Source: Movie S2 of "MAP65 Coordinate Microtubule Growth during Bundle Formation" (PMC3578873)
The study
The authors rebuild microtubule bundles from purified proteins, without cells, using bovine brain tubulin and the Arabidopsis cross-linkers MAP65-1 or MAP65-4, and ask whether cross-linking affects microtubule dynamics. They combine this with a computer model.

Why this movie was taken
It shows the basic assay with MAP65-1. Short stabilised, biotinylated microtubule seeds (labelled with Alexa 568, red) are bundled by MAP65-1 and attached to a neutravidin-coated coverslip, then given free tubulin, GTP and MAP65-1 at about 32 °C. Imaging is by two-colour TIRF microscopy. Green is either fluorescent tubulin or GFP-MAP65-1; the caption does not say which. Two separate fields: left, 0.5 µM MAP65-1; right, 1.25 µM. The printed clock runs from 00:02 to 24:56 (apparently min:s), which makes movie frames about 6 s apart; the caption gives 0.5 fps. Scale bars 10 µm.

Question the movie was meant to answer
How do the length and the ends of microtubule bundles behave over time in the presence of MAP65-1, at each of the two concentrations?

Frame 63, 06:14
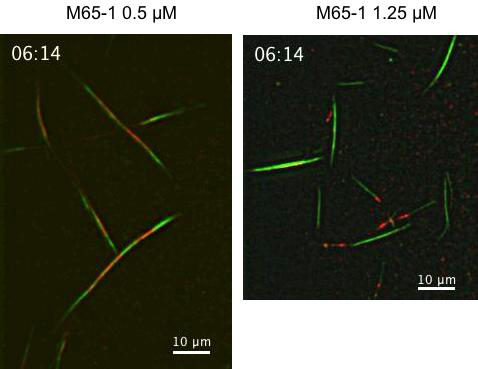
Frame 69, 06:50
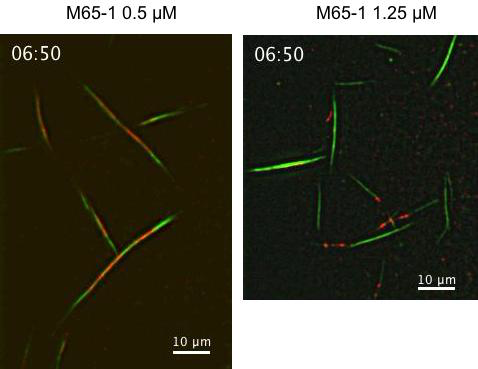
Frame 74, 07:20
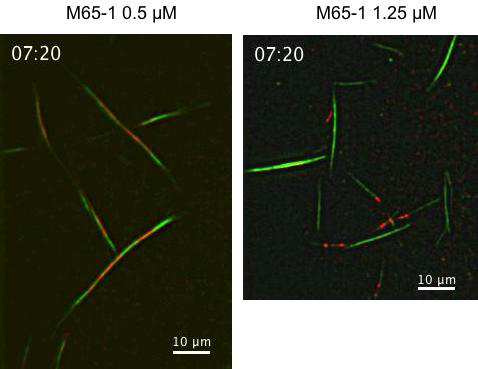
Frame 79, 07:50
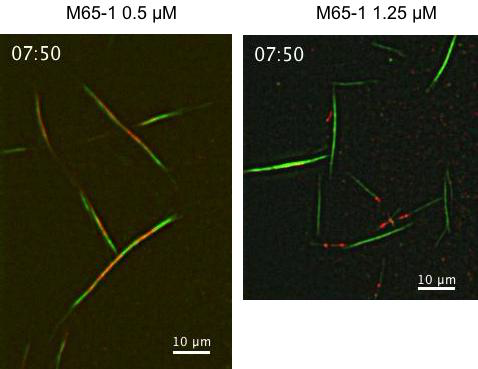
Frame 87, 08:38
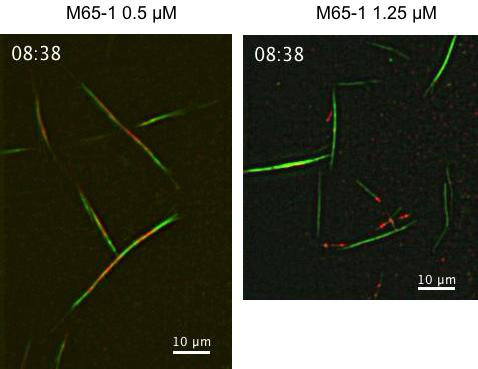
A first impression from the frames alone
The linking filament looks rich in seed label, not only in the label of newly added polymer. Seen: in the later close-ups (about 12:02 to 24:56) the connection and the upper end of the short bundle carry clear seed-channel signal. The connection brightens while showing less of the second label than nearby growing tips. Established: microtubules elongated from free tubulin should carry the second label if it is tubulin, and stabilised seeds should not lengthen. Inference: the bridge may contain seed pieces that joined end to end, bound from solution, or slid along the bundle, so its roughly fourfold brightening need not be growth. Bleed-through, separate scaling of the two channels (the background also shifts toward the seed channel with time), or labelled tubulin released from seeds could mimic this.

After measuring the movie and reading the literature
Seed dye joins one end of a bundle link
The faint filament linking two microtubule bundles looks partly like ordinary growth, but its lower end and the bundle end it meets gain real seed dye, most likely because seed-bearing filament joins there from the side or from solution.

Does the thin filament joining two MAP65-1 bundles consist of new polymer or of seed material? The needed test, raw channels with a depth signal, cannot be run here, so how the seed dye arrived stays unproven.

Most of the link behaves like growth. Two brightness fronts run down it from the upper-left bundle at 1.32 and 1.73 µm/min, either side of the paper's mean plus-end rate of 1.58. The cleaner front adds green with almost no red. The warm colour of this stretch is not evidence of seed dye: the line is too faint for its hue to be encoded well, and an isolated faint filament in the same field looks much the same. Here the first reader was wrong.

The lower third and the bundle end it meets are different. Of 9 newly lit regions in the 0.5 µM field, 7 are green (red/green gain 0.15-0.28). The two exceptions are both on this link: the short bundle's upper end, 0.79, and a tiny patch at the upper-left bundle's foot. Red at the upper end rises more than tenfold while the bundle's own seed is constant, and its other tip gains over fourfold in green with hardly any red. Bleed-through and global rescaling cannot do that. So red label was added at 1 bundle end, and the first reader was right to doubt that all brightening there is growth.

How it got there is less clear. A faint red strip seems to lie about 1.4 µm beside the final axis from the start. It exceeds 28 of 28 empty strips, but is only about 3.5 sd above them. The red position then moves 0.9 µm inward, while seeds nearby move 0.3 px or less. That suggests a strand being zippered in. But seeds can also land from solution: one does so abruptly at frame 28-30 in the 1.25 µM field, and loose seed-labelled filaments land in the movie without MAP65. The rise at our bundle end has two moderate steps, near frames 110 and 192, so capture is a serious rival. Sliding and annealing are less likely.

The dyes are a further limit. The paper uses green tubulin in some experiments and red tubulin with GFP-MAP65-1 in others. The colours here favour the first, but do not prove it.

The parts of the paper I read do not describe this, and its model fixes each seed. Assembly of bundles from free filaments by a MAP65 relative is known. This is one example of a known kind of event, useful mainly as a caution when brightness is read as growth.

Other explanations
1. Capture from solution (about 35%, the second route above). For: it is seen once in this movie: a red seed lands beside another seed in the 1.25 µM field, red 6740 to 9195 with the largest 3-frame steps at f28-30; loose red filaments also land in S1. At the 0.5 µM upper end the largest 5-frame red steps are +62 at f192 and +53 at f110, against sd 14.8, so the rise is not purely smooth. Against: no separate arriving piece was seen at the link, and these steps are far less sharp than the landing.

2. Sliding of seeds along the bundle, about 5%. For: the red edge creeps from about row 140 to 133. Against: the own seed's red is conserved and bands stay in place.

3. End-to-end annealing, about 3%. No abutting seed ends are resolved.

4. Green is GFP-MAP65-1 and dynamic tubulin is red, about 12%. The paper does this in Figs 1C, 2A right and S3A right, where polymer is yellow or orange. Against: 18 of 21 newly lit regions here are green-dominated (0.15-0.46), with red seeds standing apart. If true, 'seed' would be wrong but the red gain would stand.

5. Codec or background hue: explains much of the upper two thirds, not the lower third or upper end.

6. Channel misregistration: offsets differ in sign between bundles (-1.31 to +1.16 px), so no single shift fits, but it limits any lateral claim below about 1 px.

7. Red tubulin released from seeds: the other growing regions gain no comparable red.

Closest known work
Nearest: PMC6616649 (opened, passages). PRC1, alone or with KIF4A, bundles dynamic microtubules that are initially free in solution; PRC1-only bundles grow outward at plus-end speed. Same: a MAP65-family protein gathers separate filaments. Differs: human PRC1, no surface seed bundles, no seed-dye readout.

PMC6533735 (opened, passages): in fission yeast, microtubules meet obliquely and then rotate into antiparallel alignment. Same: contact then lateral alignment. Differs: motor-driven, in cells.

PMC4999061 (opened, passages): two-colour annealing of stabilised microtubules over hours; slower, no bundler.

PMC4141329 (opened, passages): plant MAP review; returned passages cover MAP65 bundling and stabilising only.

PMC3578873 (source, opened): same assay, no report of this.

PMC7290007: not opened, title and opening only. Eight searches were run; earlier work outside PMC was not searchable.

Left as new: only the example, seed dye added to one MAP65-1 bundle end in this movie.

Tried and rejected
My first scale (28 px bar, read from the reduced sheet) was wrong; speeds and distances were redone at 37 px. My crop cut the right and bottom of the 0.5 µM panel, so boxes labelled 'main right tip' and 'right bundle tip' may include bundle middles; the region count in a check uses nearly the full panels. A fixed-path kymograph mixed sideways motion with brightness and was replaced. Red haloes beside bright bundles were treated as compression. A search for moving red pieces on the link found none; the discrete-step test does find the visible seed landing in the other field, so a comparably sharp, bright arrival on the link would probably have shown. 'Fourfold brightening' is not one number; it depends on segment and channel.

